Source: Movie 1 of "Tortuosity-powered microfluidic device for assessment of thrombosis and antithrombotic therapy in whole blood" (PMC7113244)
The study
The authors build a PDMS microfluidic device with four parallel, narrow, wavy channels, modelled on stenosed and tortuous arterioles. They perfuse small volumes of human whole blood through it, and test it as a way to assess clotting and antithrombotic drugs under flow.

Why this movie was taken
It shows whole blood flow in the microchannels of the device. It is a single brightfield view without fluorescent markers, showing bends of the tortuous region. Channels are designed to be 200 µm wide and 75 µm high. In the paper's usual set-up, the channels are coated with rat tail collagen type I and a syringe pump at the outlet pulls recalcified citrated blood through at 70 µl per min; the movie's legend does not state the donor, coating, flow rate or any treatment. The printed clock runs from 00:00:00 to 00:13:20, apparently h:min:s, which would be about 10 s per frame. Scale bar 200 µm.

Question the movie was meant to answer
What does whole blood look like in the tortuous channels during perfusion, and does its appearance change over time or along the bends?

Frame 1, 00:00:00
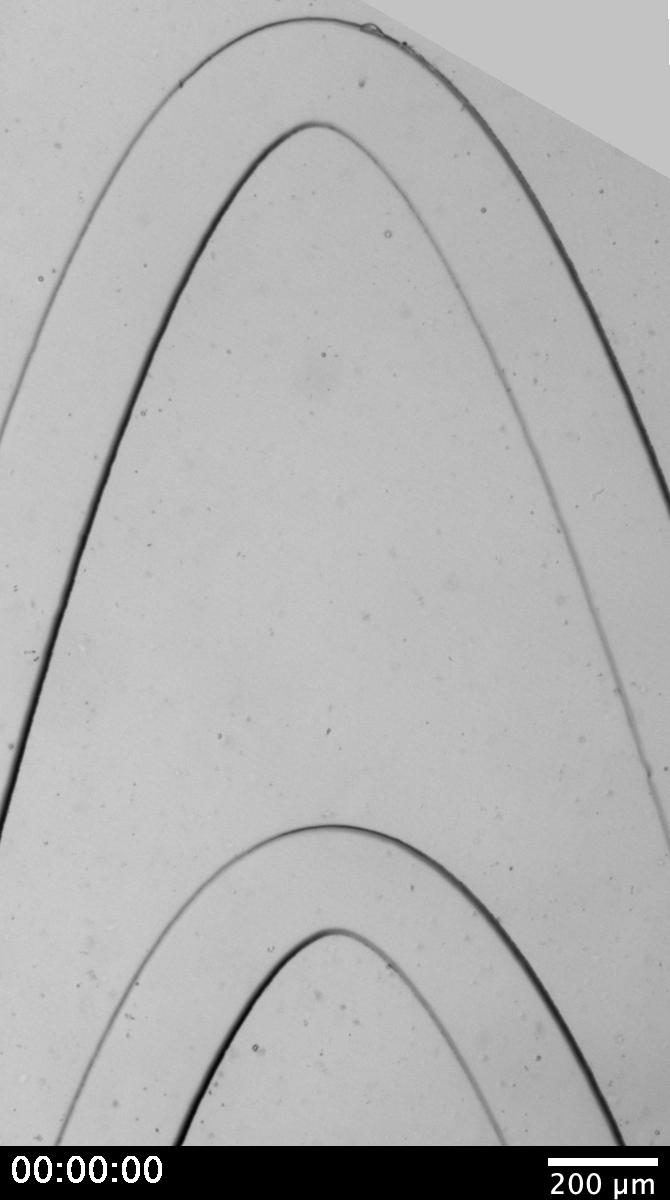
This system is an artificial arteriole: two neighbouring hairpin bends, each about 200 µm across, with walls of PDMS instead of endothelium. Without the endothelial cells that normally restrain clotting through prostacyclin, nitric oxide and thrombomodulin, haemostasis here would depend on the blood and the surface it meets. If the usual collagen coating is present, von Willebrand factor from plasma should bind it and catch passing platelets through GPIb. GPVI and integrins would then activate and anchor them, while recalcification lets the coagulation cascade make thrombin and fibrin. At the paper's usual flow, split evenly among four channels, I estimate a wall shear rate near 1,500 per second, high enough for von Willebrand factor to matter. The bends add shear gradients that may favour deposition at particular sites. Without labels, contrast will come mainly from red cells, whose haemoglobin absorbs and whose bodies scatter light; platelets and fibrin will be hard to identify.

At time zero, blood has not reached these bends. Both lumens are as clear as the surrounding PDMS, with no red cell column and no visible thrombus; whether they hold buffer or air cannot be told. The scattered specks lie inside and outside the channels alike, so they are not adherent blood cells. This gives a blood-free baseline.

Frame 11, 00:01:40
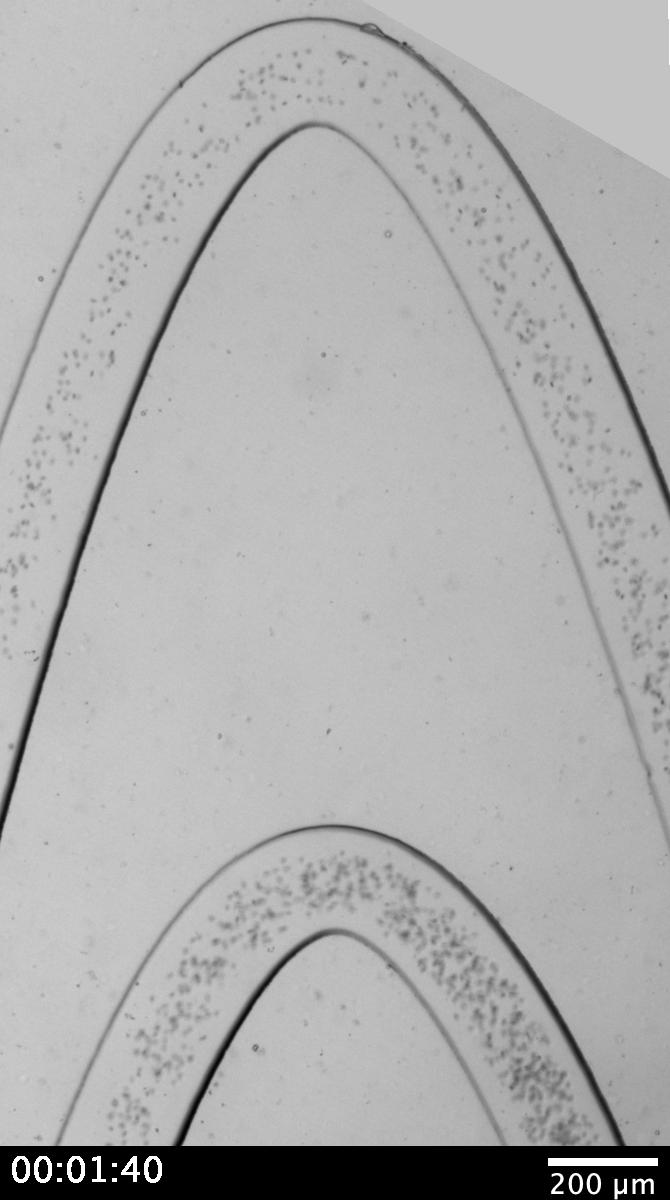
Blood now enters both bends as a dilute leading edge, probably of red cells because the dark bodies are numerous and about cell-sized. The first cells arrive in both right limbs by 40 s, pass the apex and reach the left limbs by about 01:10, and remain densest upstream. Both nested bends carry cells in the same direction, as parallel channels should. No air–liquid boundary is seen to pass, so the lumens were probably prefilled with buffer that blood is displacing and mixing with. Cells occupy the core and spare the side walls, as expected when fast central fluid leads; red cell migration away from walls may add to this.

By the printed clock this front covers about 60 µm per second. Wall shear is then a few per second at most, so my earlier 1,500 per second does not apply here. The inner bend fills more densely, suggesting unequal or earlier delivery to that channel.

The cells are mostly separate, with no wall-attached mass: this is filling, not visible clotting, though small platelet deposits could be missed.

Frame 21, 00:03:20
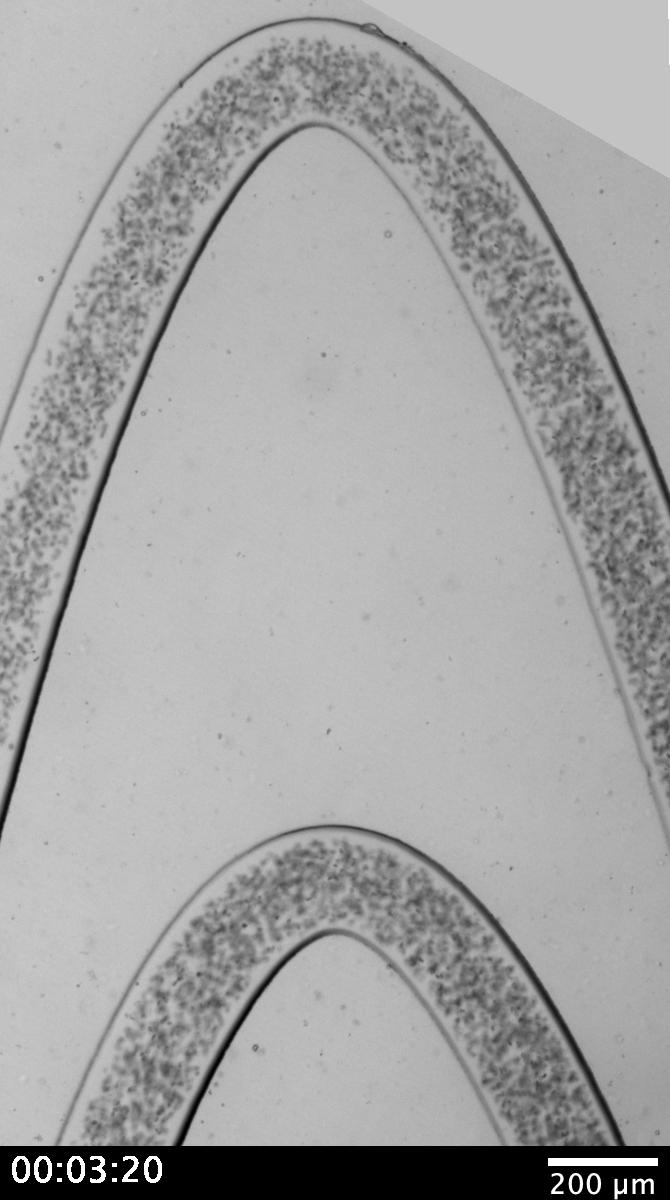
Blood keeps displacing the prefill, and both bends now carry a crowded red cell core. The inner bend fills first, changing little after about 02:30. In the outer bend, the dense suspension follows some 40 s later, rounds the apex and reaches the left limb by about 03:00. The unequal delivery I suggested earlier therefore looks more like a delay between bends. The advance again implies about 60 µm per second, although single cells cannot be followed at 10 s spacing.

The core has widened toward both walls, as expected when slow near-wall fluid is replaced last. At the apex and left limb of the outer bend the clear margin is wider along the outer curve, about 50 µm, than along the inner curve, about 30 µm. Slow viscous flow is fastest on the shorter inner path of a bend, which would probably flush the outer curve last. The remaining clear margins may also reflect red cell migration inward. Many cells are still resolvable, so the blood is probably still diluted; undiluted blood this deep should look nearly opaque.

The mottling could be cells overlapping in depth or early rouleaux, which low shear favours. No fixed mass grows from the walls, so visible clotting has not begun.

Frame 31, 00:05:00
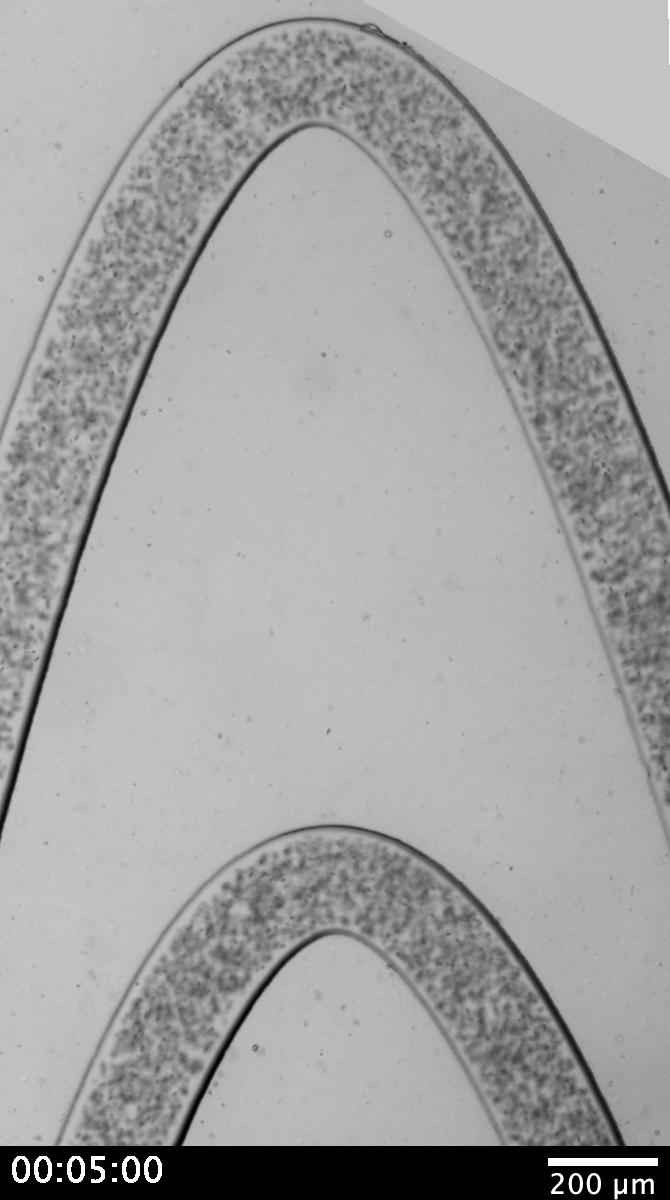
Red cell density in the core has reached a plateau, while blood continues to replace the prefill by spreading sideways. From about 03:20 the core of each bend darkens little more, but it has moved closer to the side walls, as slow near-wall fluid is exchanged. The outer bend's right limb stays slightly darker than its left throughout these 100 s, longer than blood needs to pass from one to the other. That difference is therefore not a filling delay; uneven illumination is a likely cause, though uneven red cell retention is possible. The inner bend also widens and changes texture.

Single red cells are harder to pick out, and the suspension looks softer and more even. More cells probably now overlap through the 75 µm depth as slow fluid near the roof and floor is exchanged; rouleaux could contribute but cannot be resolved.

The mottling rearranges between frames, so the cells are still moving. Pale gaps, roughly 30 µm across, appear in the inner bend's left limb at 04:10 and 05:00 but do not persist between. They are probably plasma or diluent between cell clusters, though a passing translucent aggregate is possible. No lasting wall deposit is visible.

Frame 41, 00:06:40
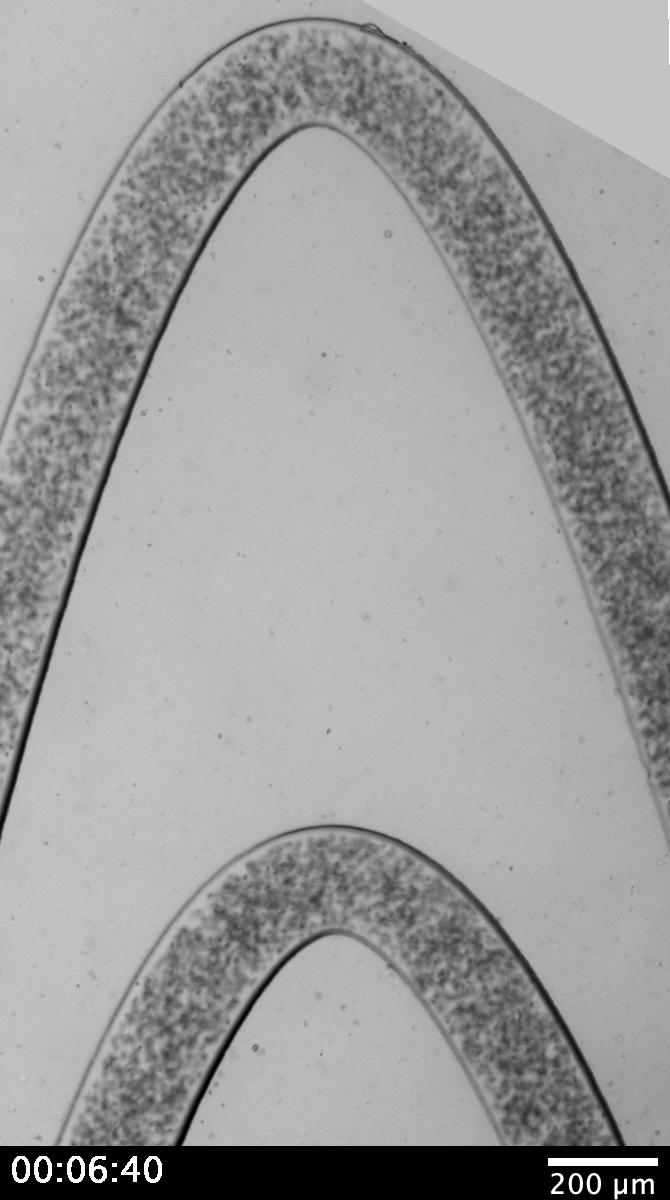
Denser blood is now reaching the bends, ending the plateau. In the outer bend the core darkens from about 05:30, the right limb leading the left by roughly 20 s, which repeats the earlier right-to-left order and speed. The left limb remains slightly paler by about the same proportion as during the plateau, so that contrast alone does not show unreplaced prefill. Red cells may also settle toward the floor in such slow flow, lag there and accumulate.

The inner bend darkens less steadily and less strongly. Its mottling gains contrast, but the dark patches keep about the same size. In other microchannels, red cell aggregates in 10% haematocrit suspensions enlarge below about 10 per second of shear (PMC6053157), so rouleaux bridged by fibrinogen are plausible; nothing here shows them growing.

Clear side margins persist, and stop filling relative to the core while the core darkens. New, denser blood probably leads along the fast core again, leaving the slow near-wall fluid behind; inward red cell migration could add to this.

The patches rearrange and pale gaps come and go, so blood is still moving. No visible clot grows from the walls.

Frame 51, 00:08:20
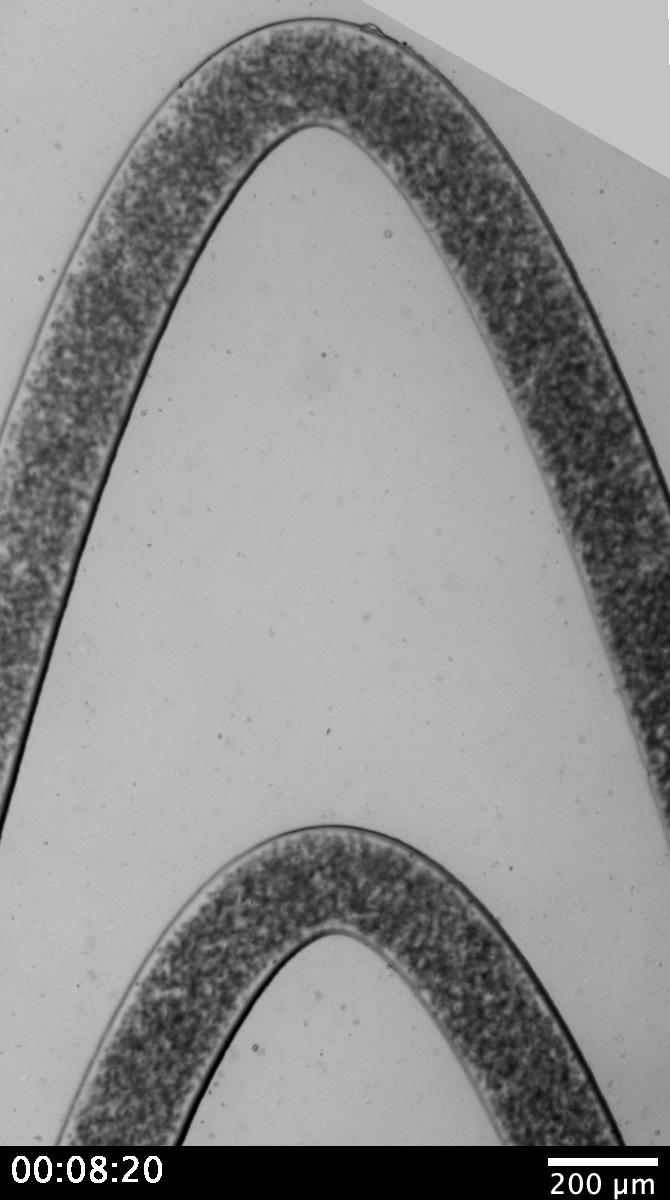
Red cell concentration is rising faster than at any time since the first filling, as denser blood passes through the bends. In the outer bend all parts darken strongly between about 07:00 and 08:20, with the right limb ahead and the left limb roughly 20–25 s behind. That order again implies transport at tens of micrometres per second, probably 60–85, whereas clotting would be expected to darken fixed sites. The inner bend darkens mainly between 07:10 and 08:00, also led by its right limb.

This surge could reflect washout of upstream prefill, or red cells settling upstream and arriving concentrated; the movie cannot separate them. The near-wall layer now darkens faster than the core, so the margins narrow and leftover prefill probably accounts for much of them. A thinner cell-free layer is also expected at higher haematocrit (PMC8671278).

Pale spaces between dark clusters are now small and mesh-like, compatible with rouleaux or overlapping cells. The mottling still rearranges and no persistent wall deposit appears, so the blood remains mobile without visible clot.

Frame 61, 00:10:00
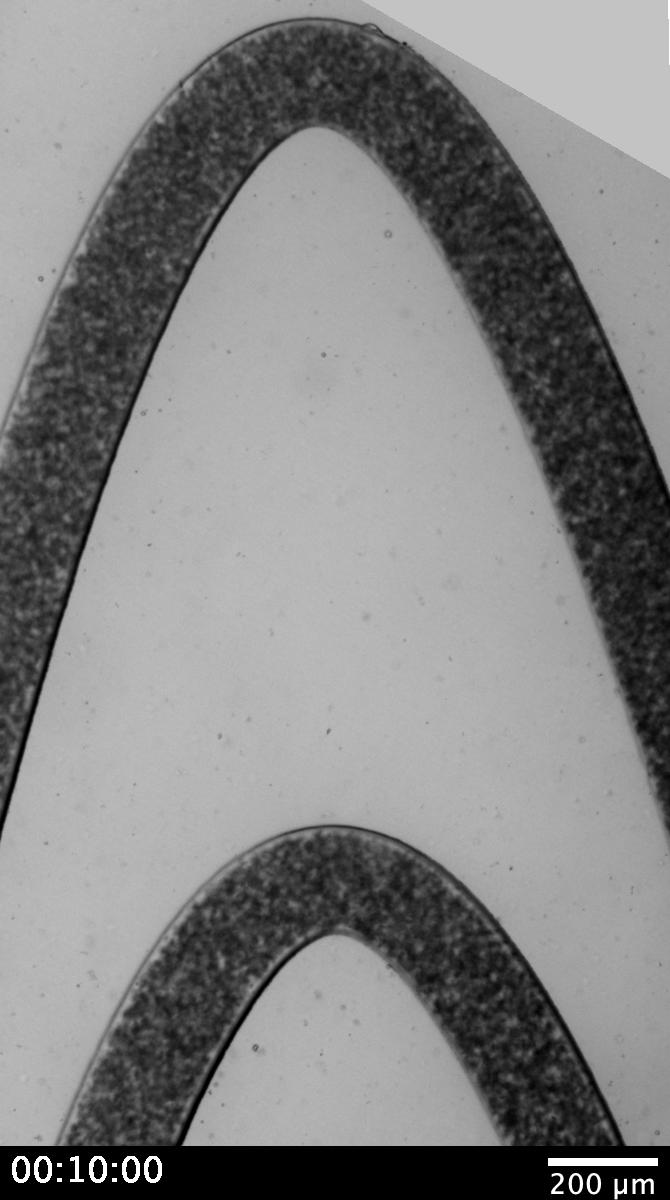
The bends are receiving still more concentrated blood, so red cell content keeps rising, though more slowly than in the preceding surge. In the outer bend all parts darken together through the interval, the left limb following the right by some 20–30 s. The roughly 2 mm bend is therefore crossed in about half a minute, and the supply still moves at tens of micrometres per second. The inner bend darkens more gradually at first, so the outer bend draws level with it by 10:00.

At that speed, settling matters: I estimate that isolated red cells sink at about 1 µm per second, so they need about 75 s to cross the 75 µm depth. That is longer than their passage through this bend, but the channel upstream could give them the time. Cells slowed near the floor may therefore add to the rising density alongside prefill washout, though a top view cannot show this.

Pale spaces shrink to small flecks as more cells overlap, and rouleaux remain possible. The red cell core now nearly reaches the walls; its slightly scalloped outer edge in the left limb changes between frames, suggesting passing clusters rather than adherent thrombus. The blood remains mobile, with no visible clot, although platelets or fibrin hidden beneath the red cells cannot be excluded.

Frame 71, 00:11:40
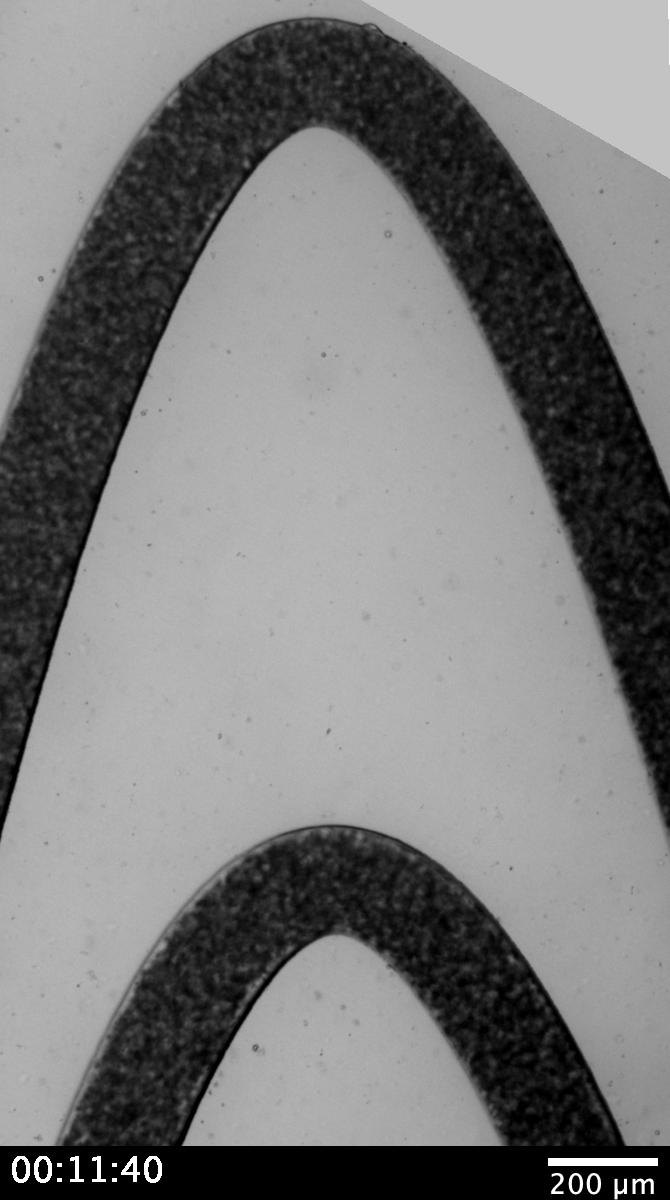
The blood in both bends is still becoming more concentrated, in a continued rise on which only slight fluctuations are superimposed. The outer bend darkens steadily in all parts, and the small fluctuations reach its left limb 10–20 s after its right. This travelling order still points to delivery of denser blood rather than clotting in place. The inner bend keeps pace and then gains faster after about 11:00, again led by its right limb, so by 11:40 it is slightly darker than the outer bend.

These lags give the speed of the concentration change; plasma may move faster if settled red cells lag near the floor.

Red cells now overlap enough to leave only fine pale flecks, so further rises in haematocrit or rouleaux formation will be harder to detect. The core lies almost against the walls, the opposite of what a retracting clot would do. Small pale flecks along the inner bend's outer wall are probably plasma gaps; translucent platelet deposits are possible, but none clearly grows. The mottling still changes, giving no sign of arrest.

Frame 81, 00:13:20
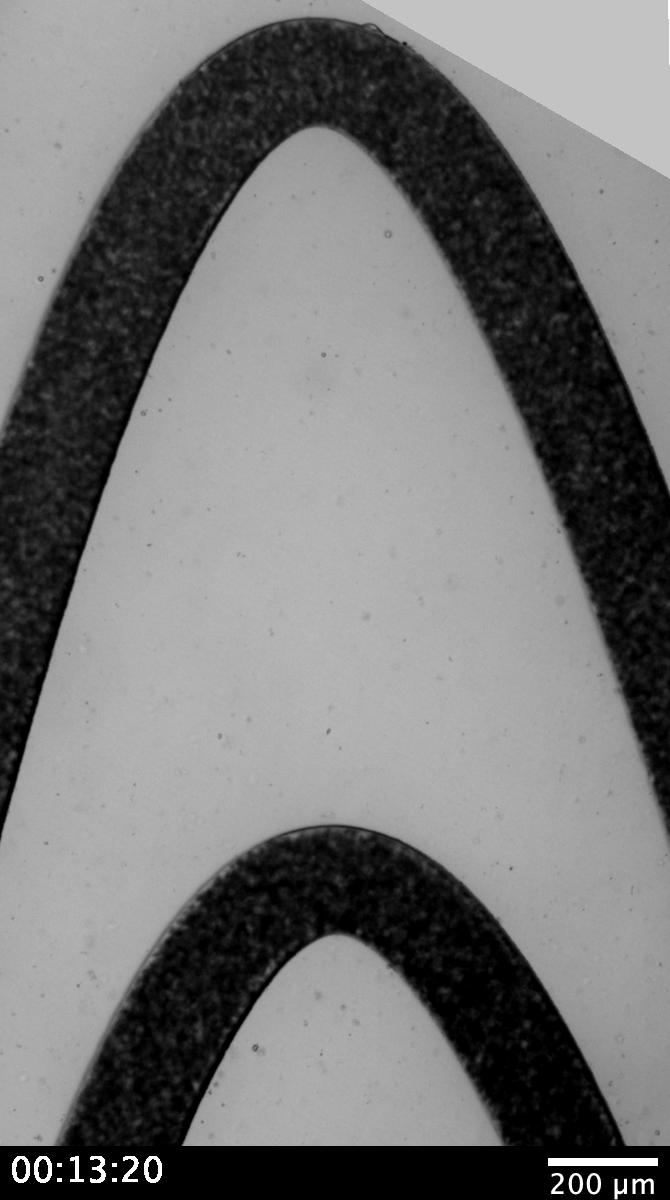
Red cell enrichment now continues mainly in the inner bend. Its right limb is nearly fully dark by about 12:00; the apex and left limb reach a similar stage more gradually after about 12:20, the same travelling order as before. The right limb is then so dark that further enrichment there could hardly be seen. The outer bend gains little after about 12:20 and is close to a plateau.

The inner bend finishes darker than the outer, as it also was when both first levelled off, so unequal red cell delivery or retention is again possible, despite my earlier preference for a simple delay. Slower flow there could let more cells settle or form rouleaux, but neither can be resolved in this dense column. The mottling in both bends keeps roughly the same patch size as in earlier, paler blood, which gives no support for growing aggregates.

Pale flecks still appear along the inner bend's walls, but individual flecks change between frames, as passing plasma gaps would, and none grows into a mass. Changing mottling still argues against arrest. Over 13 minutes, the blood's changing appearance is therefore best explained by progressive filling and red cell enrichment, with no visible occlusion or bend-specific thrombus; small platelet or fibrin deposits could remain hidden.

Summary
This artificial arteriole lets blood meet walls without endothelium, where collagen, if present, could recruit platelets through von Willebrand factor and recalcified plasma could make fibrin. What the movie shows is filling. At 00:00:00 both bends are clear. The first cells arrive by 00:00:40, and by 00:03:20 separate red cells crowd the core while side margins stay clear, as expected when slow near-wall prefill is replaced last. Core density then holds a plateau until about 00:05:30, while cells spread toward the walls. A second rise follows, fastest between about 00:07:00 and 00:08:20 and slower afterwards. The right limb leads the left each time this order can be measured, so denser blood is being carried in rather than darkening in place. The core nearly meets the walls by about 00:10:00. The outer bend levels off near 00:12:20, while the inner bend keeps darkening to 00:13:20. By the printed clock, the changes travel at about 60–85 µm per second, several hundred times slower than the paper's usual flow would give. The legend does not confirm the frame interval, so absolute speed, shear and settling all rest on that clock. Mottling keeps rearranging, and no growing wall mass or occlusion appears.

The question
The movie answers partly. Whole blood first looks like scattered cells in a clear lumen (00:01:40), then a crowded, mottled column with clear margins (00:03:20 to 00:06:40), and finally a dark, nearly wall-to-wall column with fine pale flecks (00:10:00, 00:13:20). Its appearance therefore changes strongly over time. Along the bends, right limbs change some 20–30 s before left limbs; a small, steady excess of darkness in the right limbs is too lasting to be filling and may be uneven lighting. During filling, the outer bend's clear margin is wider along its outer curve at the apex and beyond. The inner bend ends darker than the outer. No lasting apex-specific deposit is seen. The movie cannot show whether small platelet or fibrin deposits form beneath the red cells, and with coating, flow and treatment unstated, the absence of visible clot cannot be explained.

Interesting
Red cell content rises in two phases separated by a two-minute plateau. This could mean washout of diluent in two stages, or red cells settling upstream and arriving concentrated. I am confident of the phases, unsure of the cause. Tracking a plasma dye alongside labelled red cells, and density-matching the plasma to prevent settling, would separate these.

The outer bend levels off while the inner bend finishes darker. Unequal red cell delivery, slower flow with more settling, or rouleaux could explain it; confidence is low, and the patch size of the mottling does not change as rouleaux growth might predict. High-speed velocimetry with measured local haematocrit, and washed red cells in fibrinogen-free buffer, would test this.

Clear margins persist for minutes, pause in their filling when the core enriches, and then nearly vanish. Slow prefill exchange probably contributes most, including the slower outer curve; a cell-free layer narrowing at higher haematocrit (PMC8671278) may add to it. Confidence is moderate. Simulations of a curved channel found no clear effect of curvature on that layer (PMC8671278), which fits a filling effect. Perfusing fixed haematocrits to steady state would test this. Labelled platelets and fibrin would show whether the wall flecks are plasma gaps or deposits.

